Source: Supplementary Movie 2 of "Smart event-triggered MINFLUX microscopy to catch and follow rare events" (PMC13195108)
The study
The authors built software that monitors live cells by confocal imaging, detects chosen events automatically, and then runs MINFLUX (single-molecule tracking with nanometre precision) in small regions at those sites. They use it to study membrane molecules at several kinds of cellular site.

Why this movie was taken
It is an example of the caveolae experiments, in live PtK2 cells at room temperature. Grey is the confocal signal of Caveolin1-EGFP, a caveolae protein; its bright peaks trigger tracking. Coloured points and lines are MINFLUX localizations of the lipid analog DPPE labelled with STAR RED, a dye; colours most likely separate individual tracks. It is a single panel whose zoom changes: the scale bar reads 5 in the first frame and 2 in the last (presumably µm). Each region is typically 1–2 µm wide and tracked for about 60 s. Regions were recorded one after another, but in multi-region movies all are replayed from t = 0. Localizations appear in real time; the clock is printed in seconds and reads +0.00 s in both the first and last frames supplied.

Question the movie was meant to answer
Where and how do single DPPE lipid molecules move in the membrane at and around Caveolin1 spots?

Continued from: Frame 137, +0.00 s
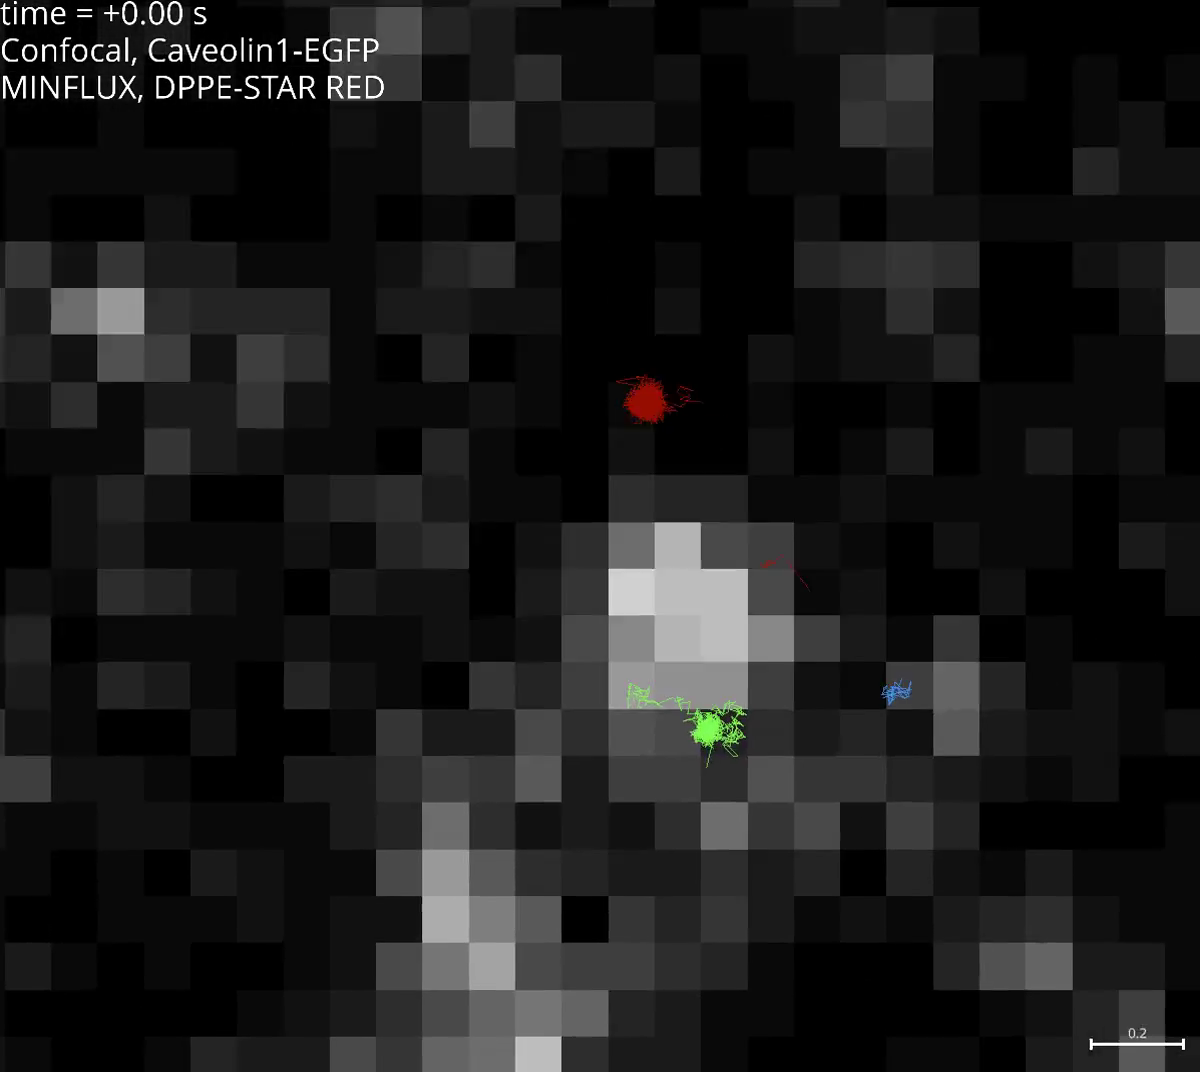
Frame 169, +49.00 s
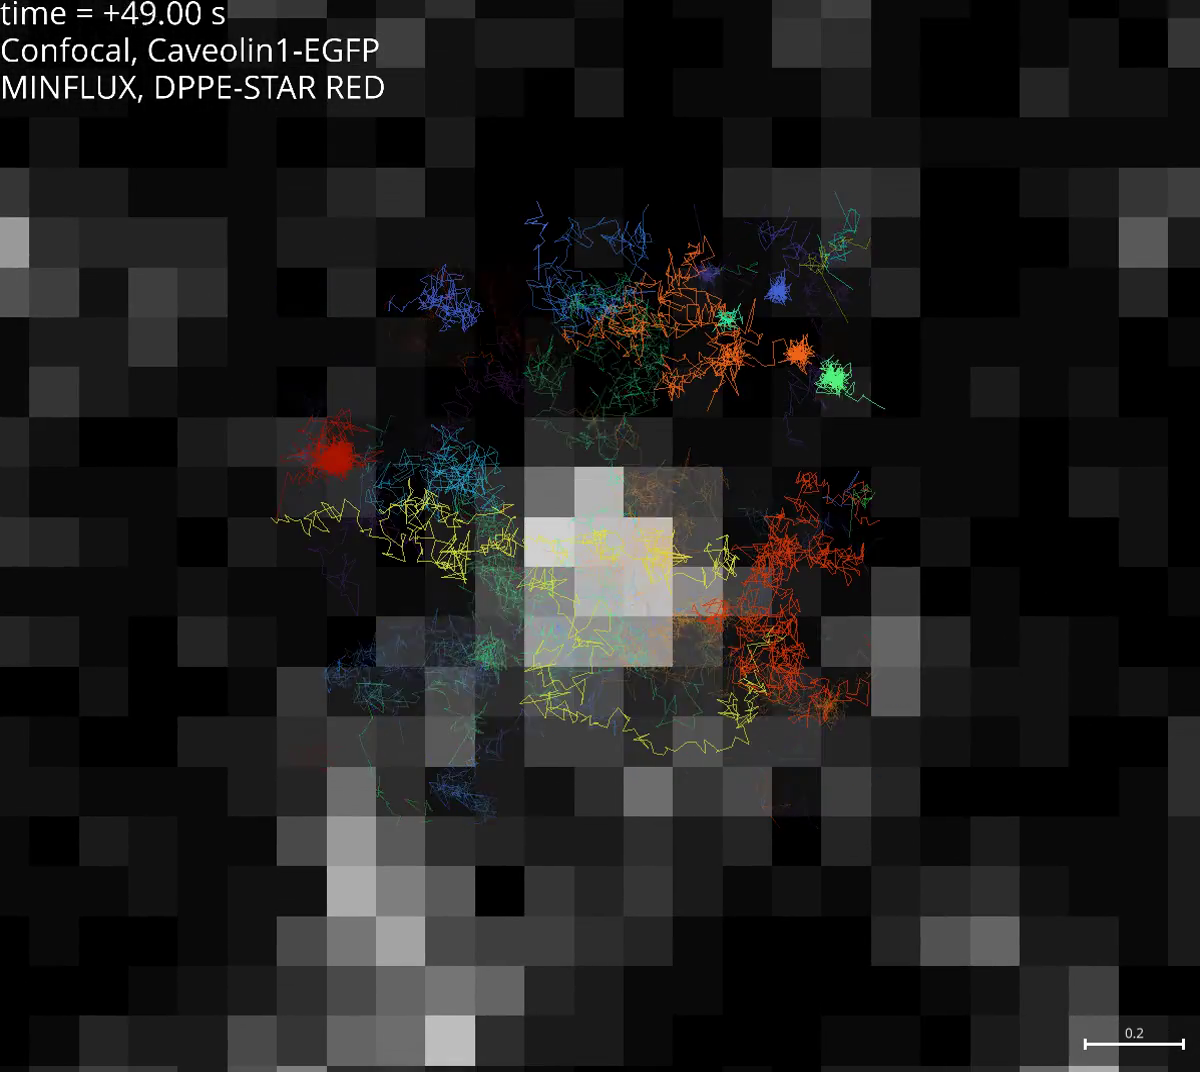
DPPE lipids move through the second site's Caveolin1 patch, and here at least one is also arrested inside it. By 5 s a meandering track overlies the brightest caveolin and its margin. By 11 s a tight knot about 50 nm wide sits within the patch, near similarly coloured wandering paths, so a mobile lipid may have been caught there. A caveola pit or neck could hold it, but one knot cannot separate that from another trap beneath the confocal blur. The first site showed its tight knots mainly at or beyond the patch's edge, so the two sites differ.

Away from caveolin, two compact spots each hold differently coloured, overlapping tracks, one by 5 s and one by 19 s, supporting fixed traps that capture successive lipids. Near 49 s a path about 1 µm long crosses the patch and runs along its margin, so caveolin is no barrier, while another track stays in a strip beside it, perhaps confined by cortical actin or cut off by the region's edge.

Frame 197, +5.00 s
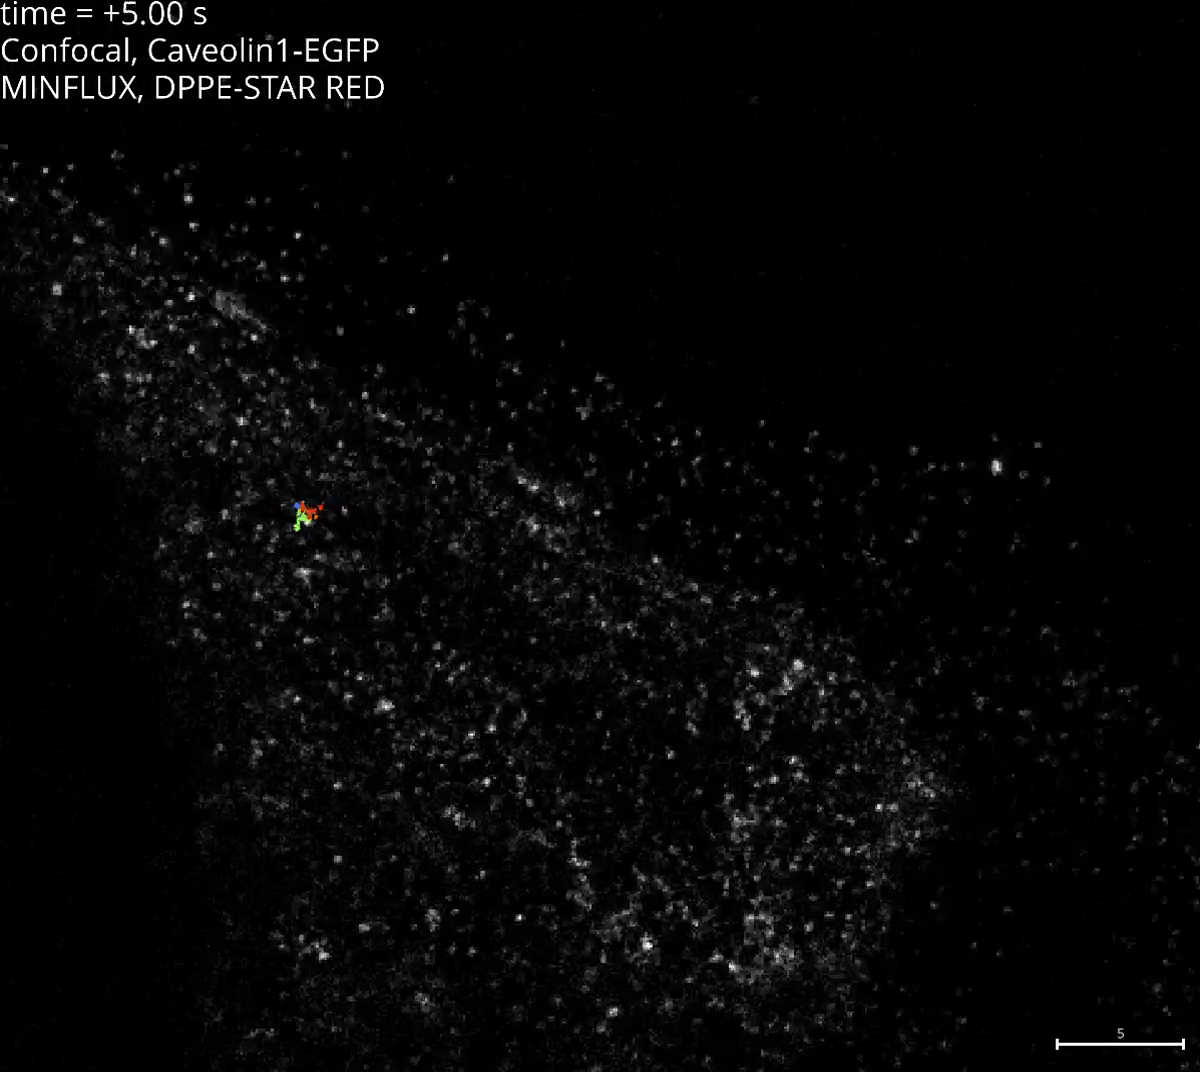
DPPE is captured again beside the Caveolin1 patch rather than on its peak. By 55 s a dense knot about 0.1 µm wide, containing two differently coloured tracks, appears roughly 0.4–0.5 µm from the peak, over dim membrane that other lipids had wandered through earlier. That suggests chance capture, or a trap that formed recently, such as a clathrin pit. Across the patch, new tracks overlap an older knot, again favouring a fixed trap with repeated visitors.

By 59 s fresh paths touch one patch edge and prolong the strip along another side. A different lipid may be using that strip, so cortical confinement remains possible, though the tracked region's edge could produce it too.

These tracks then disappear by display, not release. As the view widens, DPPE tracks of a third site appear about 20 µm away, deeper in the caveolin-rich cell body; their thinning as the clock runs backward is a rewind.

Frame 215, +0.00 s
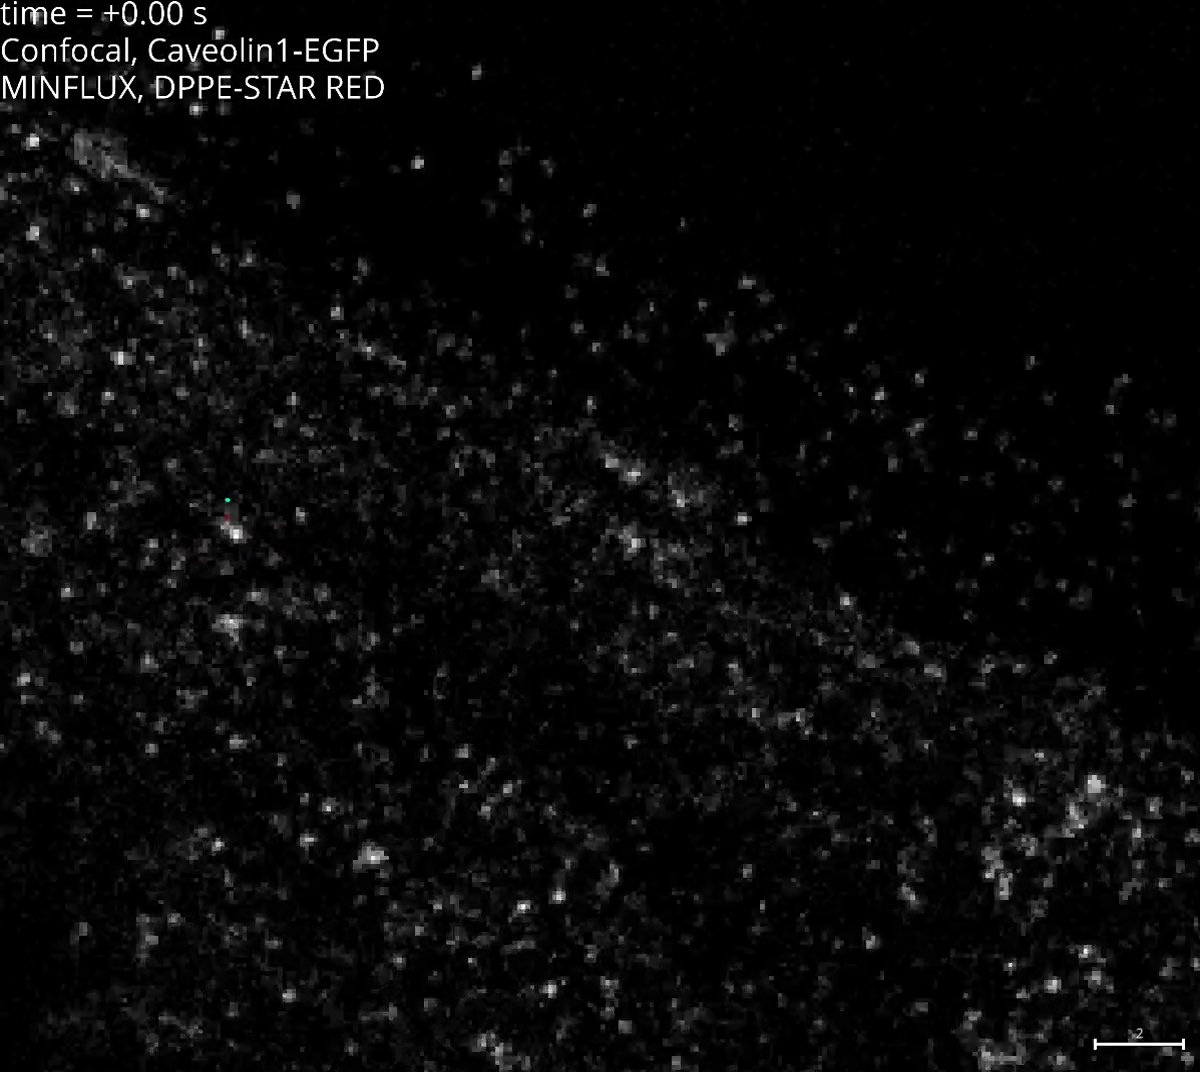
No new lipid behaviour can be read here, because the clock returns to zero and the view closes in on the third site. The DPPE tracks present at 5 s shrink to a few opening points, which is a reset of the display rather than lipid leaving or being released. In the earlier view, DPPE tracks from this site already spanned about 1 µm by 5 s and overlay the Caveolin1 punctum now exposed, so lipid probably explores this membrane quickly, by one mobile molecule or several.

The opening localizations lie roughly 0.5 and 0.8 µm from the punctum's peak, on one side of it. Their small extent would fit molecules that are nearly held, but this magnification cannot resolve their motion. This punctum sits among many other Caveolin1-EGFP puncta, well inside the cell margin, so DPPE here may meet several caveolae within a micrometre or two. That makes it a useful comparison with the site near the border, although many neighbouring caveolae would also make any single trap harder to assign.

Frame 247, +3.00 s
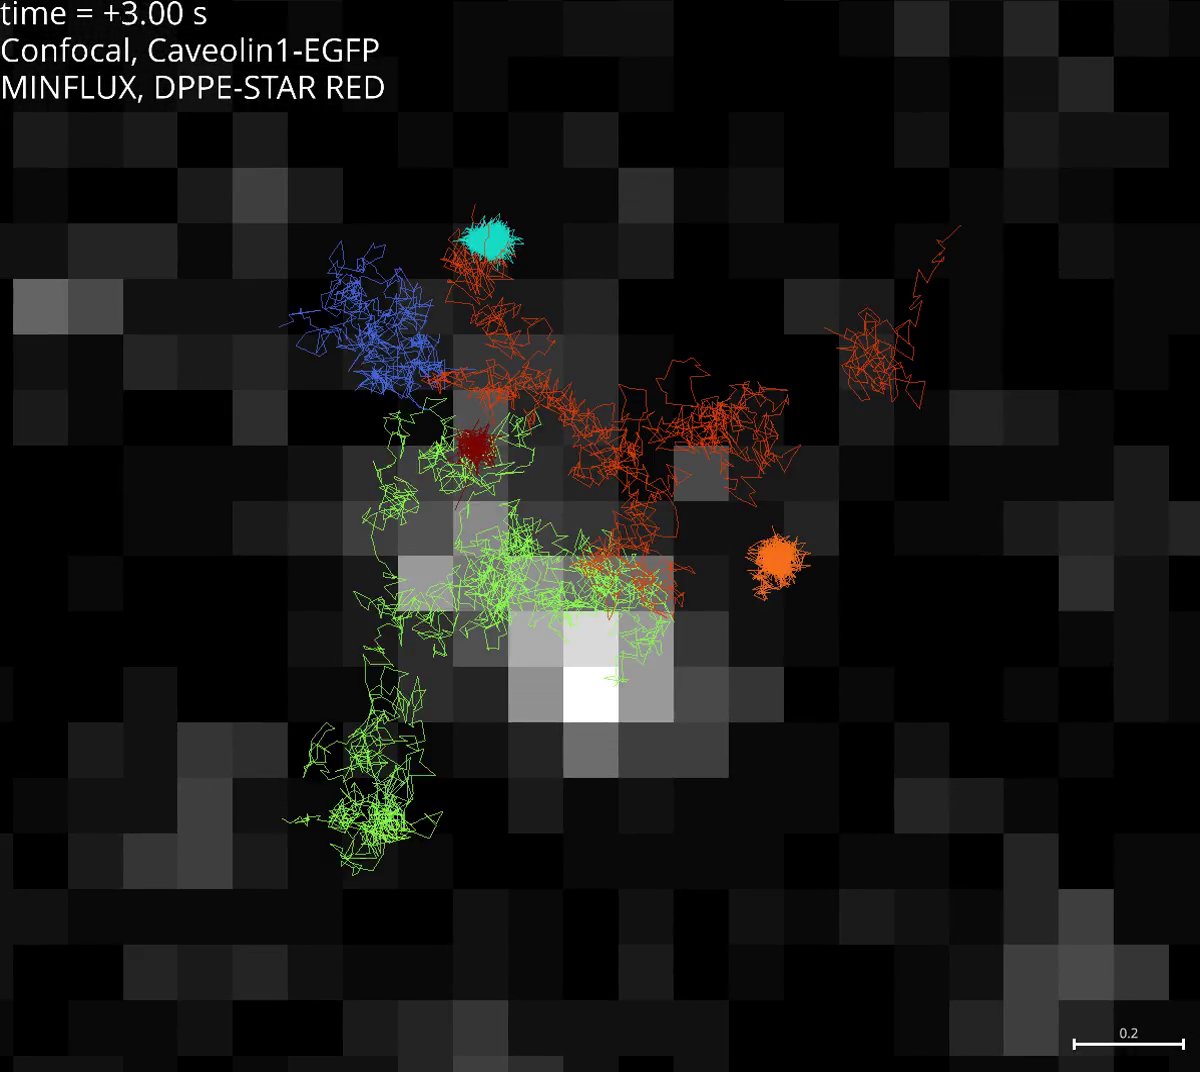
DPPE lipids at this third Caveolin1 site split within 3 s into fast wanderers and nearly stationary molecules. One path begins beside the caveolin peak's flank at 1 s and by 3 s has run back along the caveolin-rich arm and out over caveolin-poor membrane, spanning about 0.85 µm, so a mobile lipid can leave caveolin-rich membrane and travel far in about 2 s. Another, complete by 1 s, links an outlying knot with the caveolin beside the peak. Caveolin-rich membrane is again accessible, but the brightest caveolin is almost unvisited so far; few tracks, or a tracked region off-centre from the peak, could explain this without exclusion.

Three knots, each about 0.1 µm wide or less, lie roughly 0.4, 0.5 and 0.8 µm from the peak, and two of them were already dense at clock zero. One sits on the dim arm, where a caveola could hold it; the others lie over little caveolin, favouring other traps or stuck probe. A looser cloud, about 0.3 µm wide, suggests temporary confinement or a short track.

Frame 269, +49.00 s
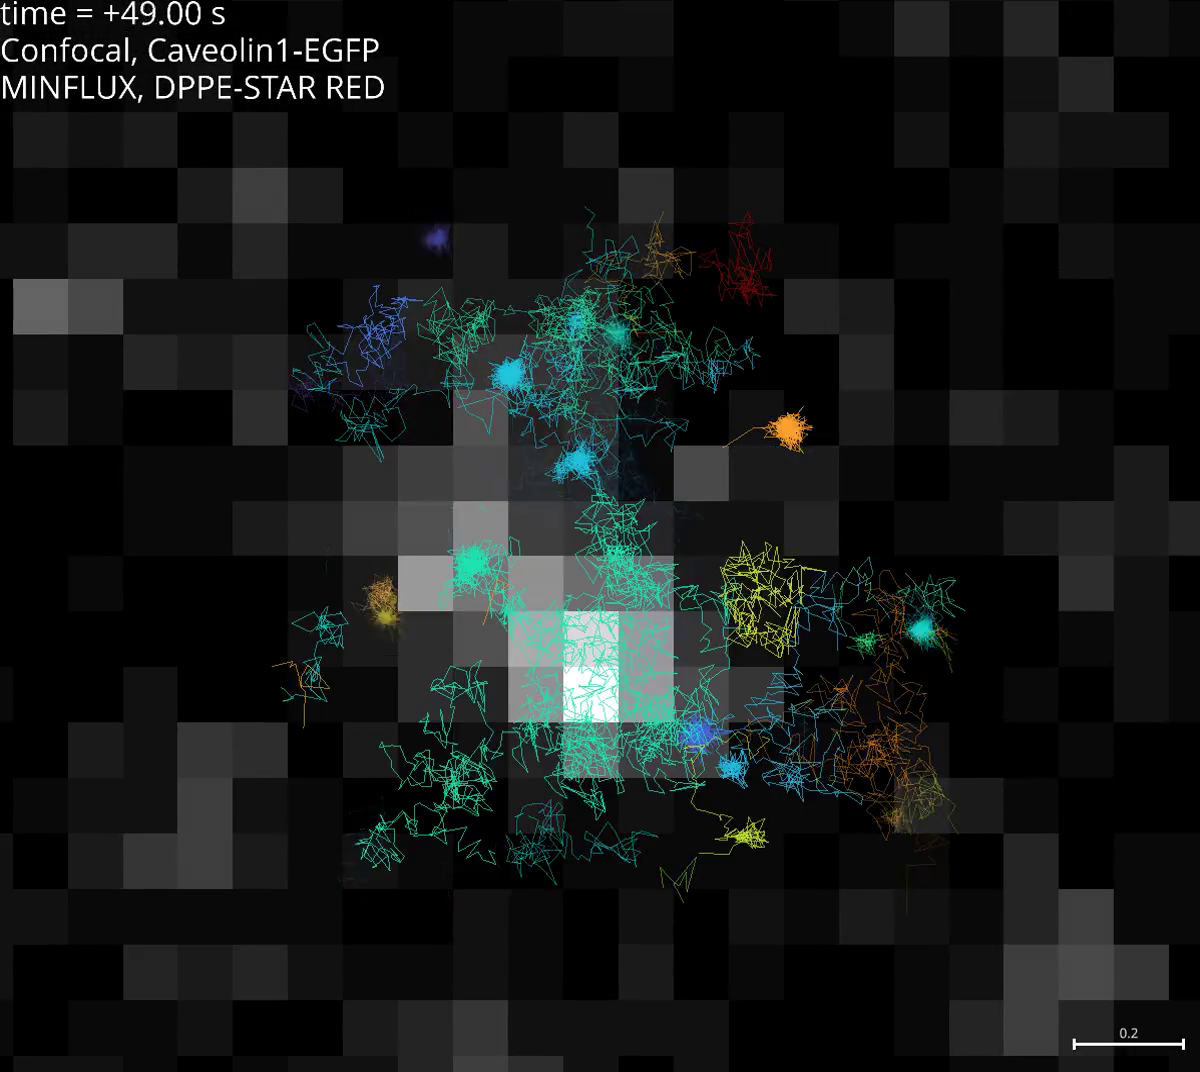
DPPE lipids now cross the third site's brightest caveolin, so its earlier near-absence there reflected sparse sampling rather than exclusion. By 30 s a path skirts the peak's flank, and between 41 and 49 s long wandering paths spread over the peak and both sides without a tight knot on it. Similarly coloured tracks link the peak to a knot on the caveolin-rich arm, about 0.3 µm away. A caveola could have held that lipid briefly, although the order of arrest and travel is not drawn.

At the arm's outer edge, about 0.4 µm from the peak, differently coloured tracks pile up on one spot by 19 and 30 s, favouring a fixed trap with repeated visitors. A different behaviour appears beside the peak by 49 s: one track evenly fills a straight-edged area about 0.15 by 0.2 µm. In other cells actin-anchored proteins corral lipids on this scale, so this lipid is probably confined rather than bound, though a tracking limit could contribute.

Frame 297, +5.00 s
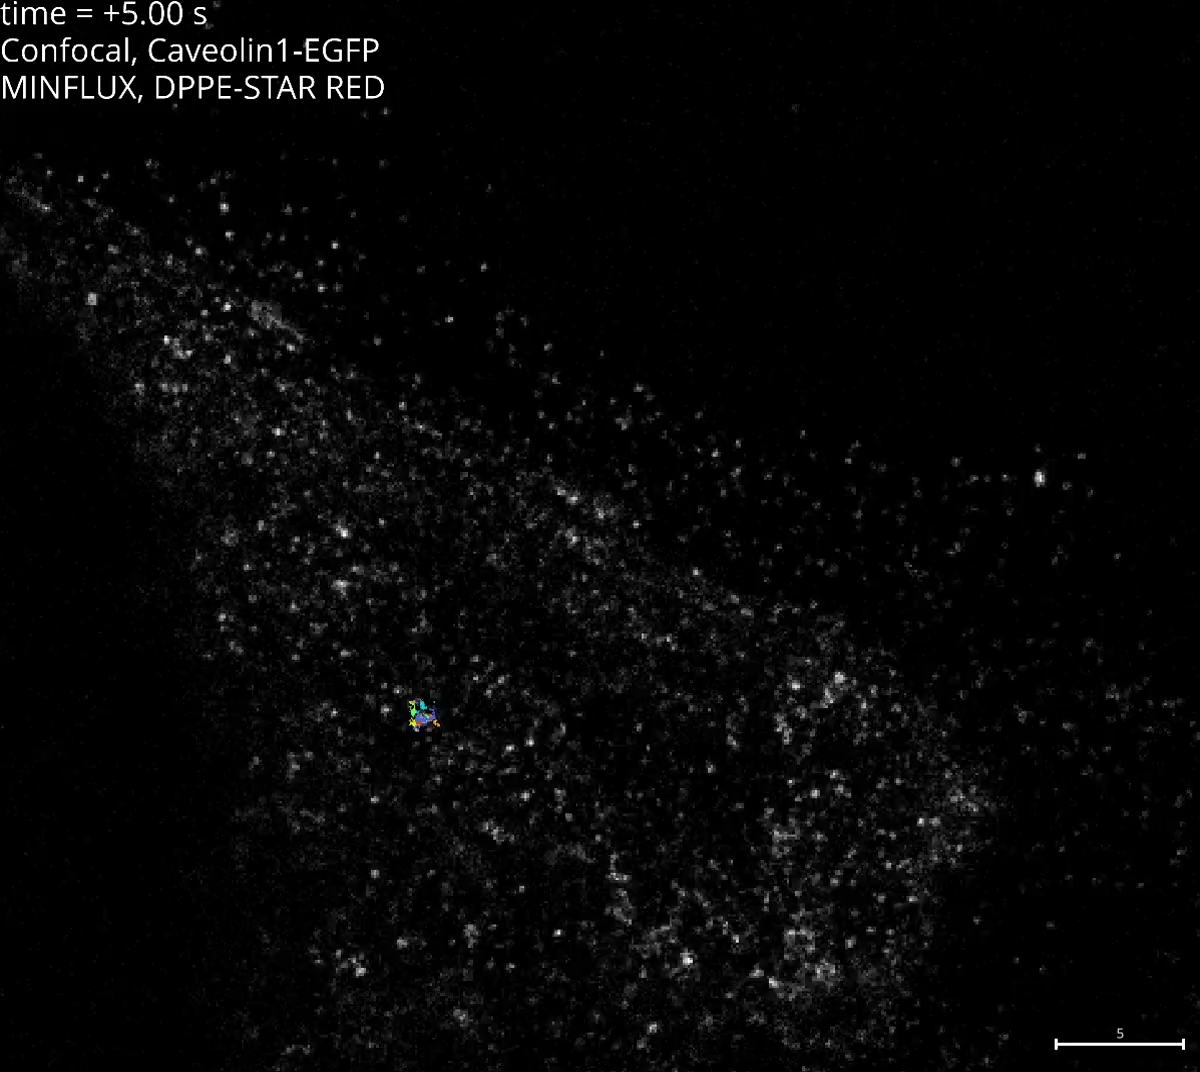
A mobile DPPE lipid at the third site passes over a place where another was held, without stopping. Little new appears by 55 s, but by 59 s one loose path covers about 0.5 by 0.3 µm on dim caveolin membrane. It overlaps an older knot roughly 0.55 µm from the peak without forming a dense knot of its own. Capture there is therefore not inevitable: the trap may bind only on close contact, may have vanished or been occupied, or the earlier molecule may simply have been stuck probe.

The third site's tracks then vanish by display, not release. DPPE tracks from an apparently fourth site, roughly 8 µm away within the caveolin-rich cell body, appear as the view widens. By 19 s they nearly fill a square about 1.2 µm wide, probably because mobile lipids explored the whole tracked region; the straight outer limits are more likely those of the tracking window than of membrane corrals. The sparser tracks at 5 s are a rewind.

